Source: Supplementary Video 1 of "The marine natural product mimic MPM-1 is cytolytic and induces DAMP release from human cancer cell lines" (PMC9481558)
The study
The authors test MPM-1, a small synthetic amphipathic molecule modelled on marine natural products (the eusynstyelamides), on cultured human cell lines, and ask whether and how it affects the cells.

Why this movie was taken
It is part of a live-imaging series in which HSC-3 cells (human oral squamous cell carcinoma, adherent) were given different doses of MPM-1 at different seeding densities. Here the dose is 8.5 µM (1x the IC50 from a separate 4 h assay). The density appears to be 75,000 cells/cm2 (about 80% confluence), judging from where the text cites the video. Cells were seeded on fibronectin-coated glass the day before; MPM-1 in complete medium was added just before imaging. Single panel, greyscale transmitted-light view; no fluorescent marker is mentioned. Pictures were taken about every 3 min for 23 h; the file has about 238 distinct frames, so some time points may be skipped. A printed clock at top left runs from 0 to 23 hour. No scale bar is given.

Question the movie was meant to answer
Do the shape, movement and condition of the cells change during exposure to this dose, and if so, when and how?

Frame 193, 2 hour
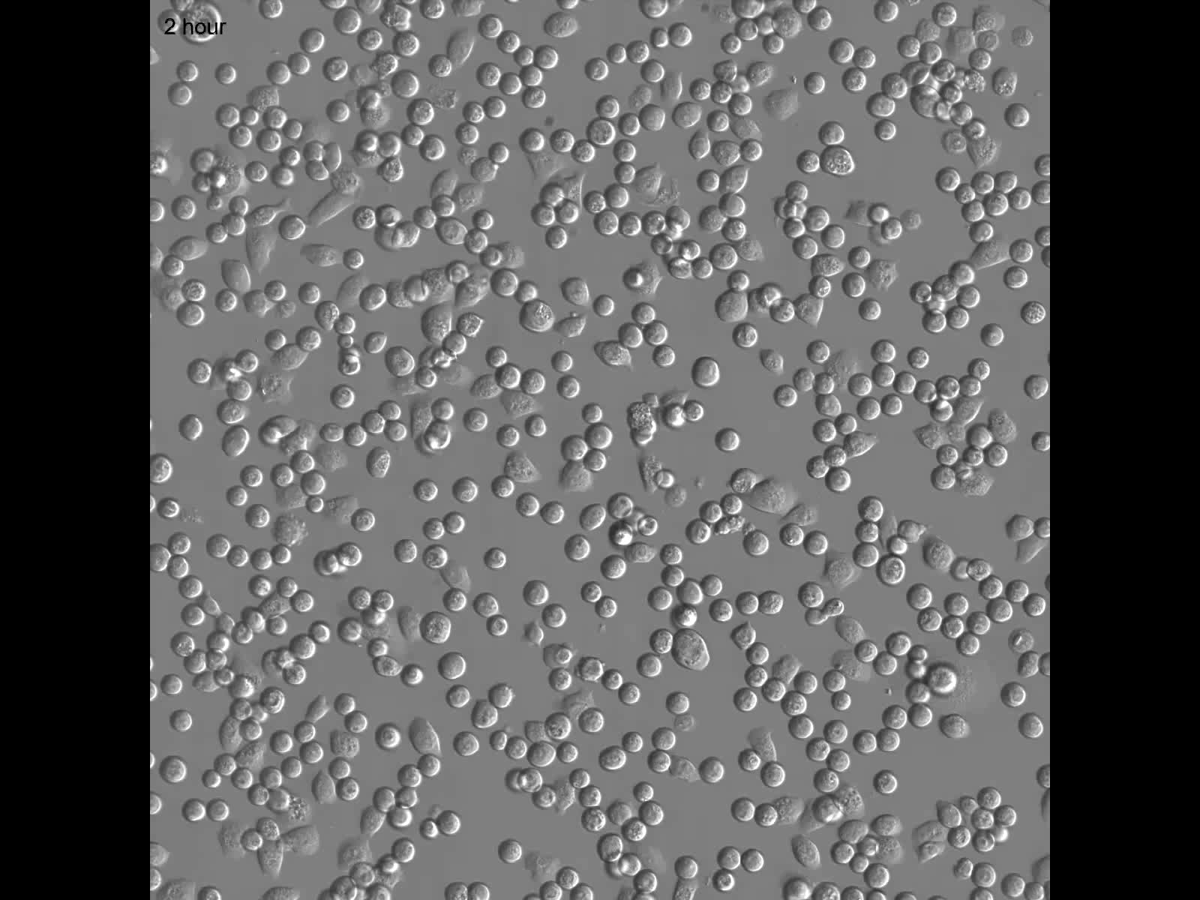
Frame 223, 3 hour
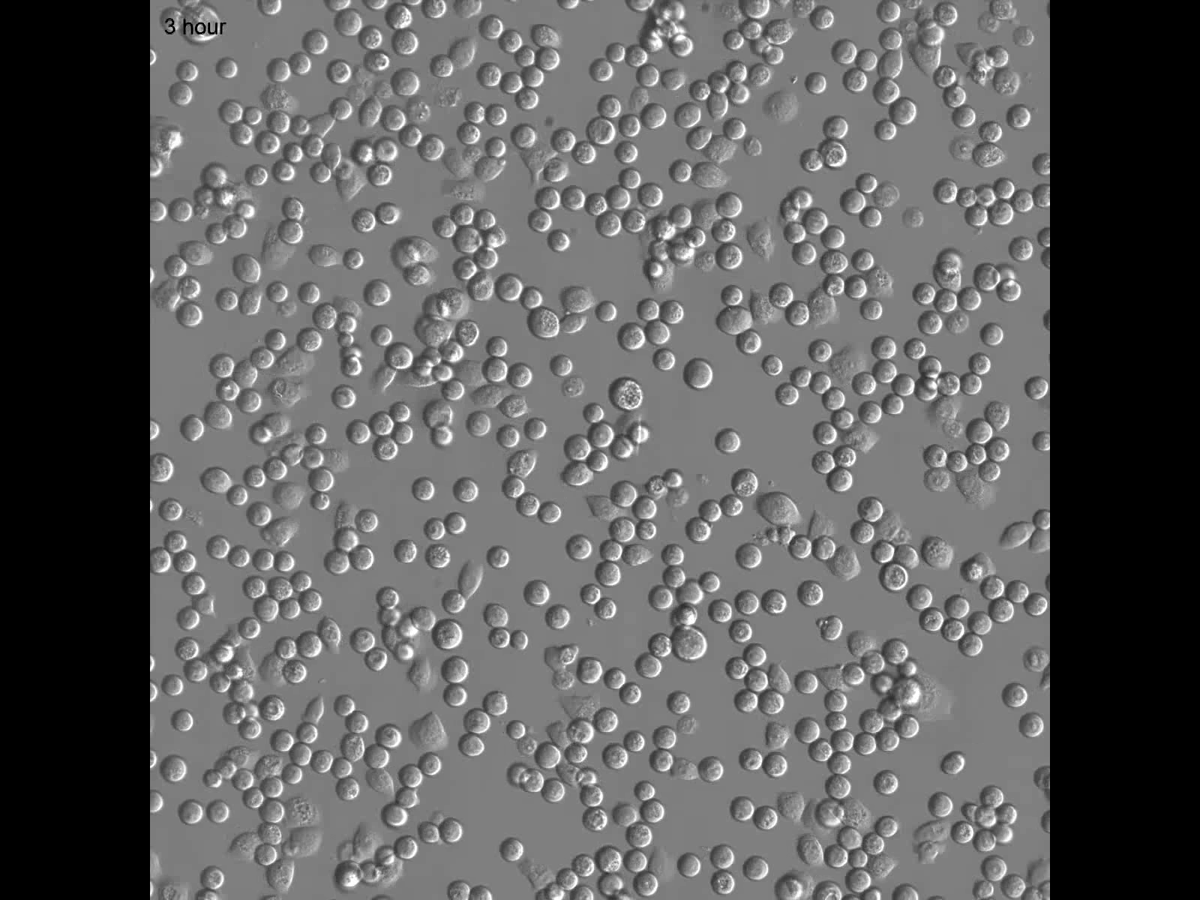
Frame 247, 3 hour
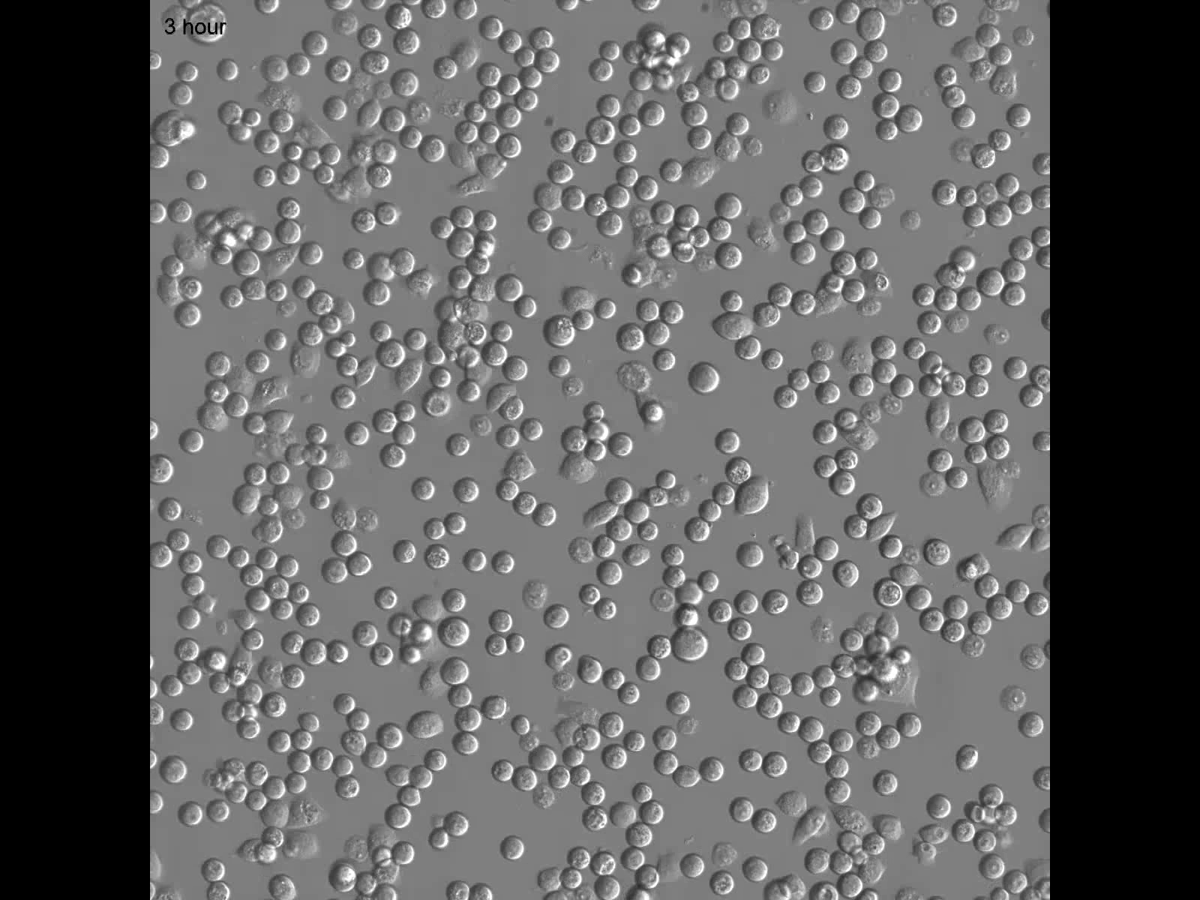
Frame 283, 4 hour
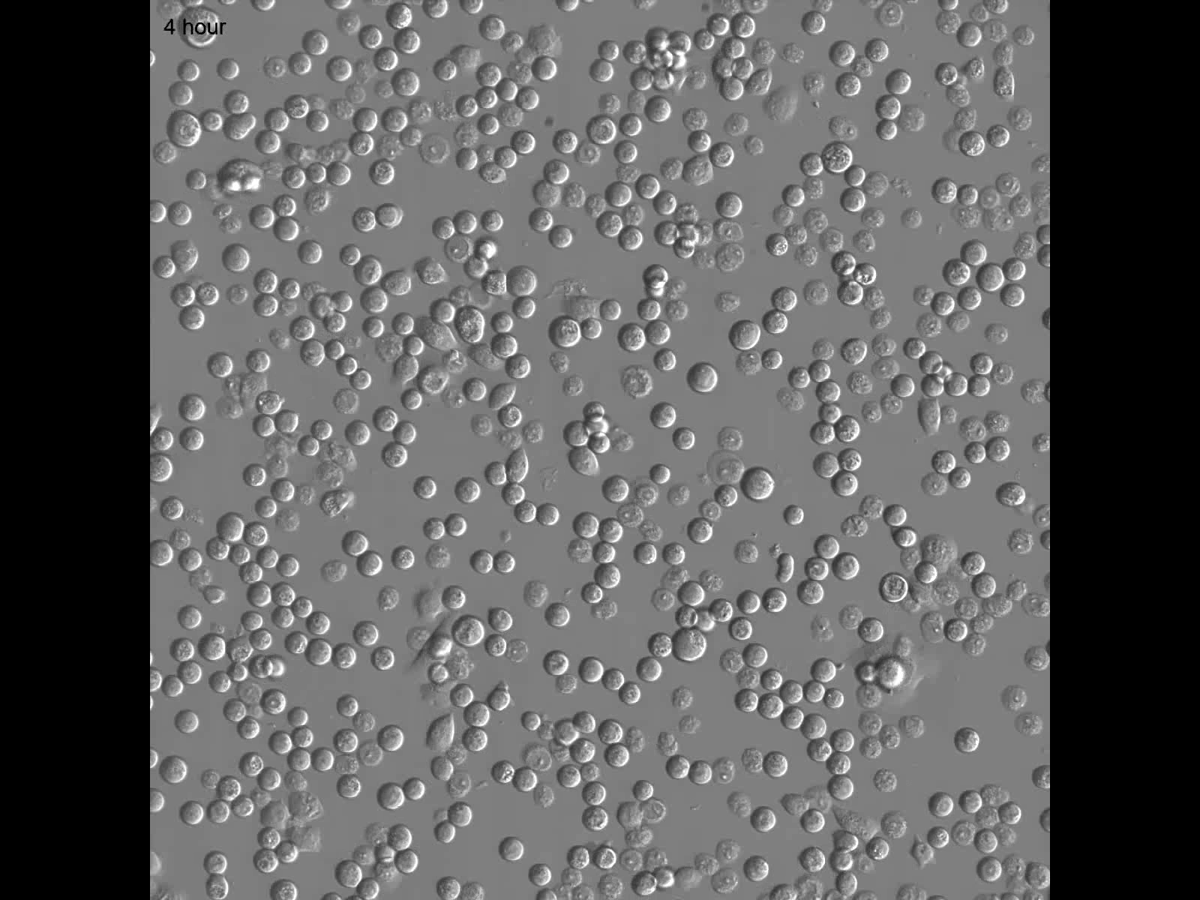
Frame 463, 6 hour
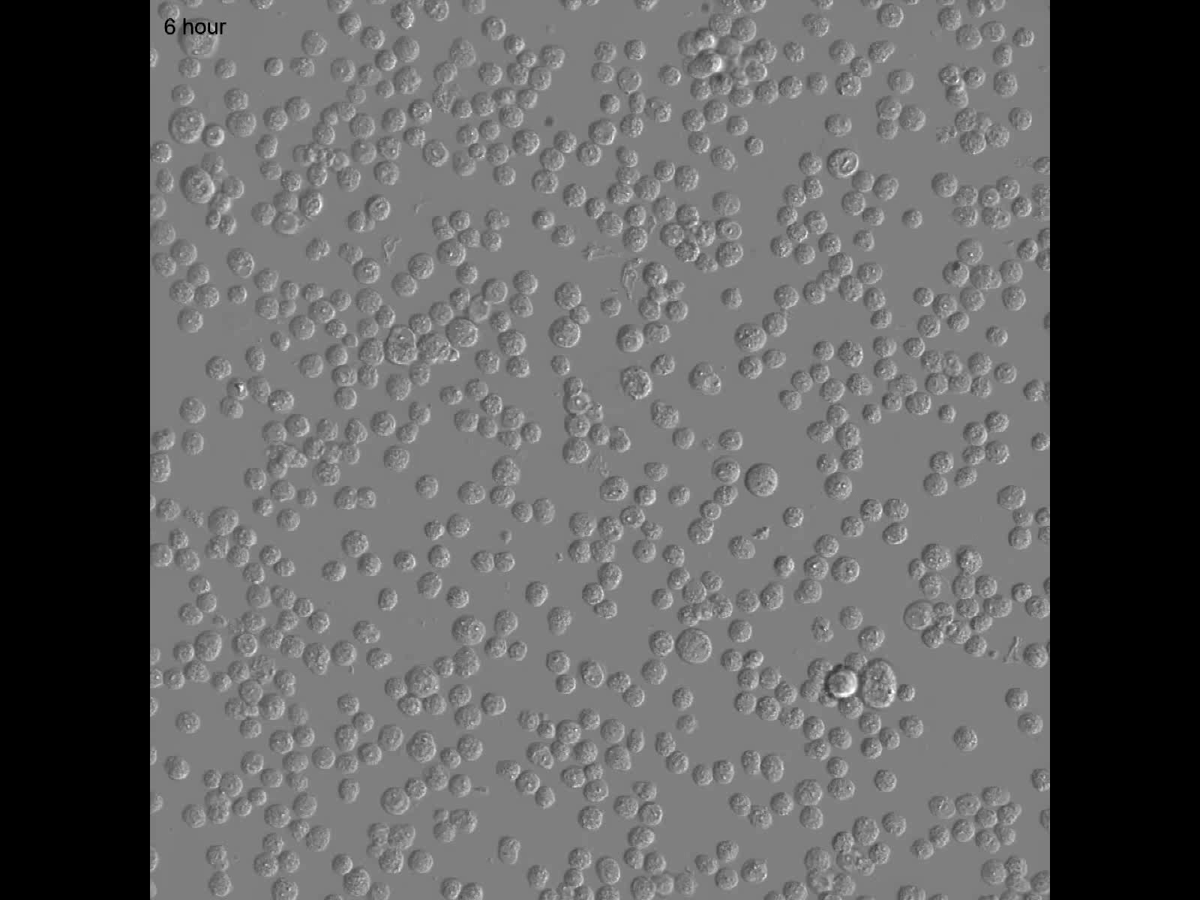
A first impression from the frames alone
The largest smooth cells are over-represented among the last to lyse. At clock 5 hour only a handful of single cells remain refractile, and several are clearly among the biggest spheres in the field, although such spheres are a small minority of the population. Some small cells also survive that late. Larger cells have less surface per volume, so a toxic amount per volume would build up more slowly if MPM-1 enters across the surface. Polyploidy or cell-cycle stage could also matter. By contrast, one large coarsely vacuolated sphere was among the first to rupture, so size may delay lysis only when vacuoles are absent. The enrichment is judged by eye, not counted.

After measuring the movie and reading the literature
A few giant cells are among last to burst
A handful of unusually large cells are among the last to burst under this drug, but across 569 tracked cells size hardly predicts when a cell bursts, and why the few giants lag is not settled.

Under 8.5 µM MPM-1 the HSC-3 cells round up, then lose their refractile edge in a wave between clock 3 and 6 hours. The reader noticed that the last bright cells were often very large. I fitted a sphere of variable radius to every intact cell and followed survivors by size.

In snapshots the observation holds. Cells of radius 14 px or more are 10 of 495 before the wave, 7 of 82 at frame 325, 5 of 27 at 343 and 4 of 14 at 361, whatever the contrast cut-off at 343. One of the last four is a body in a pile, so the clean late count is three, plus one giant that lysed at 355. By tracked cells the enrichment is borderline (8 of 78 against 23 of 491, p=0.057), and it is absent in a ghost-size measure that omits clumped giants. Small cells also persist.

The interpretation as a size rule is not supported. In 569 tracks lysis time does not rise with radius (rho 0.06), nor in 388 cells intact at frame 283 (rho 0.009). One result goes the other way: intact cells at 325 are on the whole larger than at 247 (p=4e-5), a shift not significant later. A crude texture score for vacuoles predicted nothing, but was not validated.

All four late giants that I traced back were still spread or irregular when most neighbours were round. That suggests a slow overall response rather than slow lysis of a large sphere. The counts are only suggestive. Large cells rounded early lysed late in 2 of 19 tracks, those rounded later in 6 of 12, but late starters cannot end early. In the fairer comparison of cells already intact at 283, it was 2 of 14 against 3 of 8, not significant, and the other cells showed no difference in the late tail. I put this reading at 40%. Drug uptake, ploidy, cell cycle and shelter in piles are untested.

At half dose the trend is the same but not significant (24/375 to 9/74, p=0.09).

The paper reports rounding, death by six hours and a density effect read as molecules per cell; Figure 3 shows large spheres without comment. In E. coli under LL37 smaller cells lasted longer, the opposite direction. This is a minor tail effect with an open cause; a DNA stain with whole-field tracking would decide it.

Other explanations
(1) Surface-to-volume delay, 15%. For: giants enriched in the last snapshots; intact-size shift 247 to 325, p=4e-5; large vs rest at landmark 307, p=0.04. Against: no graded size effect by track (rho 0.06 and 0.009); early-rounded large cells lysed at median 301, equal to the remaining early-rounded cells, landmark 283; small cells also persist. Could still act in the top 1-2%. Uptake was not measured. (2) Polyploidy or cell-cycle state, 15%: untestable without a DNA label; could cause both size and late rounding. (3) Shelter in piles, 15%: for, the left-edge and lower-right giants carry or touch stacked bodies (2 of 4 inspected); against, the right-of-centre one is free of a pile. (4) Chance plus a size cut chosen afterwards, 15%: 3-5 cells, track test p about 0.05, S2 p=0.09. (5) Visibility: rejected for contrast cut-off. (6) Vacuoles cancelling a size effect: not supported; a crude texture score at 247 gives rho=0.04 with lysis (n=406) and leaves radius at 0.05. That score was not validated against hand-scored vacuoles, so this is weak.

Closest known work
Nearest opened: PMC6298785 (passages), single E. coli under LL37. Same: size related cell by cell to time of membrane action (383 cells), and a molecules-per-cell effect. Differs: bacteria; there smaller cells resisted longer, tied to the division cycle. Not opened, abstracts only: PMC10380821, PMC13455339, giant polyploid cancer cells that outlast therapy over long times. Not opened: PMC11379400, single bacteria differing in survival under cecropin. Left as possibly new: only that about 3-4 giant HSC-3 cells in one movie lyse at the end of an MPM-1 wave. Searches in checks showed no paper on mammalian cell size and lysis time, but they were few and word-based.

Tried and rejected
Watershed with hole filling merged clumps, replaced. Ghost diameter as size measure: rho 0.33, set aside because the ghost/live ratio, not live radius, carried most of it. First two S2 fits used the wrong shear direction, discarded; 264 degrees worked on overlay. S2 detections include clump and background false hits, so counts after about frame 925 are unreliable. S2 has a blank picture at 709-712, before the analysed span. Not run, no calls left: manual tracking of all large cells, recount without the pile body, a validated vacuole score, local crowding as a covariate.

